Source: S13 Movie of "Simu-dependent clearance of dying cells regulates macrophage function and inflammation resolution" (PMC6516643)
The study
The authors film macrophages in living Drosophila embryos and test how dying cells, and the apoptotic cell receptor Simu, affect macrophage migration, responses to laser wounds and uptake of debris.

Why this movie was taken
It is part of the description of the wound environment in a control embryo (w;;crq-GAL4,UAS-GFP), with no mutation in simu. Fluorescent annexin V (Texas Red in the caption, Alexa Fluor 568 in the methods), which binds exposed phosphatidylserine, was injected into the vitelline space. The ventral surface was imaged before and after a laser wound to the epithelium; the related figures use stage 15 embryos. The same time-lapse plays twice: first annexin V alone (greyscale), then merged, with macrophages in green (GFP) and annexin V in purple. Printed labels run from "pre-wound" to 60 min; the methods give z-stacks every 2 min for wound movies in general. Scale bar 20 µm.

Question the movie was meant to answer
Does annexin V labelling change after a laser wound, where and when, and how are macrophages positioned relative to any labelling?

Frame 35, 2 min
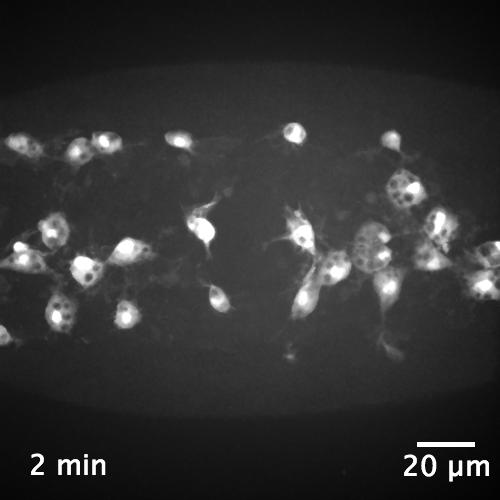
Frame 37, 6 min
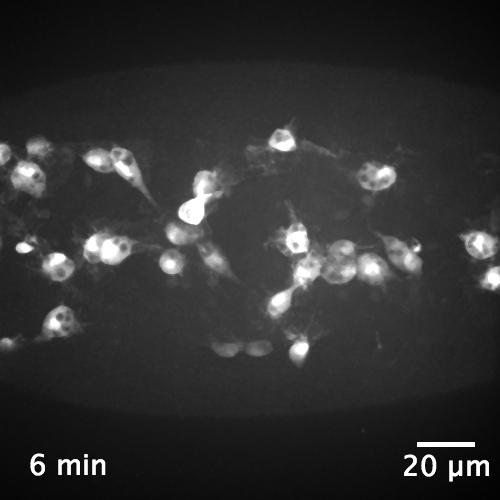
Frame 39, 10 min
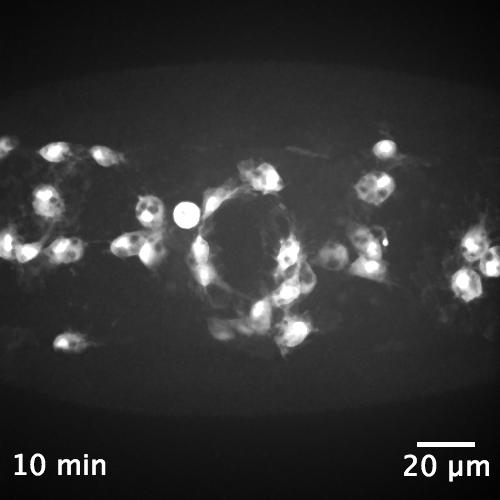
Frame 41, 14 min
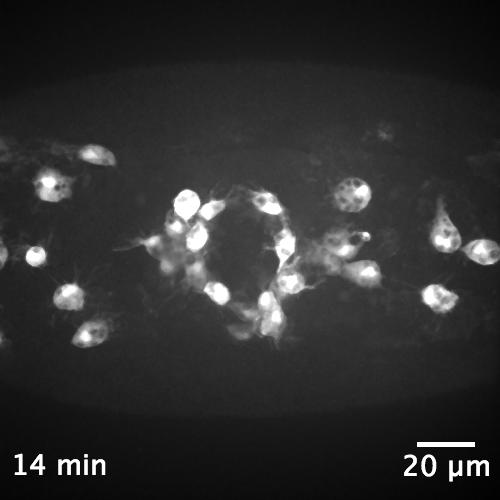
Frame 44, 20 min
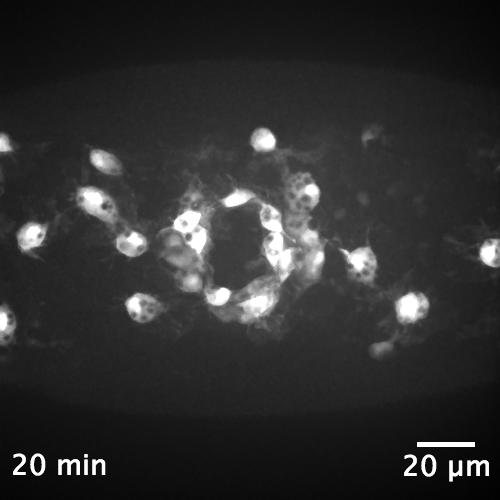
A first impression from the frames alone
Macrophages ring the wound before phosphatidylserine labelling becomes strong. Seen: macrophages converge by 4-6 min and nearly encircle the gap by 10 min. The annexin V rim is still faint then, ragged only by about 22 min and clumped from about 34 min. Inference: an earlier cue, not heavy phosphatidylserine exposure, starts recruitment, so corpse recognition may act later on retention or clearance. Slow probe binding or diffusion could create part of the delay.

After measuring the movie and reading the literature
Macrophages encircle wound before annexin V turns bright
In one fly embryo, macrophages surrounded a laser wound within about 10-12 minutes, over 20 minutes before a dying-cell label reached half its final brightness, but the label was already faintly present from 2-4 minutes, so its brightness cannot show what first called the cells.

What this movie lacks comes first: it cannot test cause. That needs a fast phosphatidylserine (PS) sensor and a rupture dye in the same embryo, with hydrogen peroxide blocked. The comparison rests on 1 of 1 embryo with annexin V; no other listed movie uses it.

What is seen. After the laser wound, macrophages close in quickly: GFP-positive area reaches half its plateau at 6-9 min in all 12 ROI/threshold settings, and the ring is nearly complete by 10-12 min. Annexin V brightness follows a slow accelerating curve with half-value at 30-31 min. Background is flat, runs are paired, and saturation affects only later frames. The observation is real.

What goes against it. 'Not strong' is not 'absent'. A broken annexin rim is visible at 2 min. After specks are filtered out it covers 240 degrees at 4 min and 310 at 6, against 35-60 in off-wound rings; macrophages cover 210 and 230. At the strictest threshold annexin trails slightly until 6 min (160 v 210 at 4 min). The faint label is about as early as the cells.

What is inferred. An earlier cue is plausible, but the lag does not establish it. A fixed debris patch present from the first post-wound frame brightens just as slowly, while in another embryo propidium iodide entered ruptured cells at once. Slow probe access and delayed edge death probably both contribute. The acceleration argues against probe binding alone, and later enrichment of annexin in GFP-positive pixels leaves room for a macrophage contribution.

What is known. The paper states that calcium-driven hydrogen peroxide is essential for efficient recruitment and assigns Simu-PS to clearance and retention. S6d prints this embryo at 10 min with a ring of cells and a faint rim. Simu single mutants recruit poorly (Fig 4), attributed to uncleared apoptosis; the one simu;H99 embryo measured recruits as fast as its control. The nearest paper, PMC11392819, plots annexin against recruitment in six wounded embryos and finds that ferrostatin-1 subtly delays early recruitment, which cuts against dying edge cells acting only late.

The macrophage half recurs in controls of 4 of 4 other wound movies, half-value by 6-12 min. All that is left as new is a lag measured in one embryo. Verdict: a correct observation, a partly supported and ordinary reading, low interest.

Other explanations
(1) First reader's full reading, PS exposure truly late and dying-cell recognition irrelevant to starting recruitment: about 15%. For: large half-time lag; simu;H99 embryo recruits on time, which bears on Simu only. Against: rim by 2-4 min; immediate PI entry in another embryo; in PMC11392819 ferrostatin-1 subtly delays early recruitment and single annexin-positive necrotic cells draw macrophages within 10 min, needing Draper.
(2) Lag purely from probe diffusion/binding: about 10% as sole cause, likely a contributor. For: slow static debris. Against: accelerating curve; the rim itself becomes blebbed.
(3) Late annexin signal made or carried mainly by macrophages: about 5%. Annexin per pixel is alike in GFP+ and GFP- areas at 12 min (4.6 v 4.9). Against my rejection: later it is 40% higher in GFP+ areas (29.6 v 21.1 at 28 min; 71.9 v 50.5 at 60) and GFP- share of signal (0.47-0.49) falls below its area share (0.56-0.58), so macrophages may concentrate some label.
(4) Splice, run misalignment, gain or saturation artefact: not supported.

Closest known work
Nearest: PMC11392819 (opened). Same organism, laser wound, vitelline-space annexin V and live macrophages; Fig 1c legend: annexin fold change at the wound edge and percent macrophage recruitment on one time axis, 6 wounded embryos, called rapid and correlated. Also a necrotic core, delayed edge death, and a ferrostatin-1 recruitment delay. Differs: correlation, not lag; opposite emphasis on cause. I could read its legend but not see its curves. LEFT AS NEW: only the numerical lag in one embryo already printed in S6d.
PMC3629559 (opened): calcium flash to DUOX/H2O2, first cells within minutes; no annexin.
PMC4985561 (opened): attractant from wound-margin cells for about 30 min, slower than H2O2 or ATP.
PMC12254109 (opened): Mcr an immediate attractant, H2O2 a priming signal.
PMC4503800 (opened): Src42A-Draper-Shark needed for recruitment.
PMC6516643 (source, opened).

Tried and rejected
Run pairing, saturation, background, ROI and threshold changes do not remove the lag. The first coverage test was inflated by floating specks (controls 95-135 deg at 2-10 min), so it was repeated after speck removal at four thresholds; early annexin survives, but at the strictest threshold it trails GFP until 6 min. The GFP+/GFP- split rejects macrophages as the main early source, not as a late contributor. The central debris patch cannot separate probe access from new exposure. Individual cells were not tracked. A search for a fast PS sensor at wounds found nothing matching.

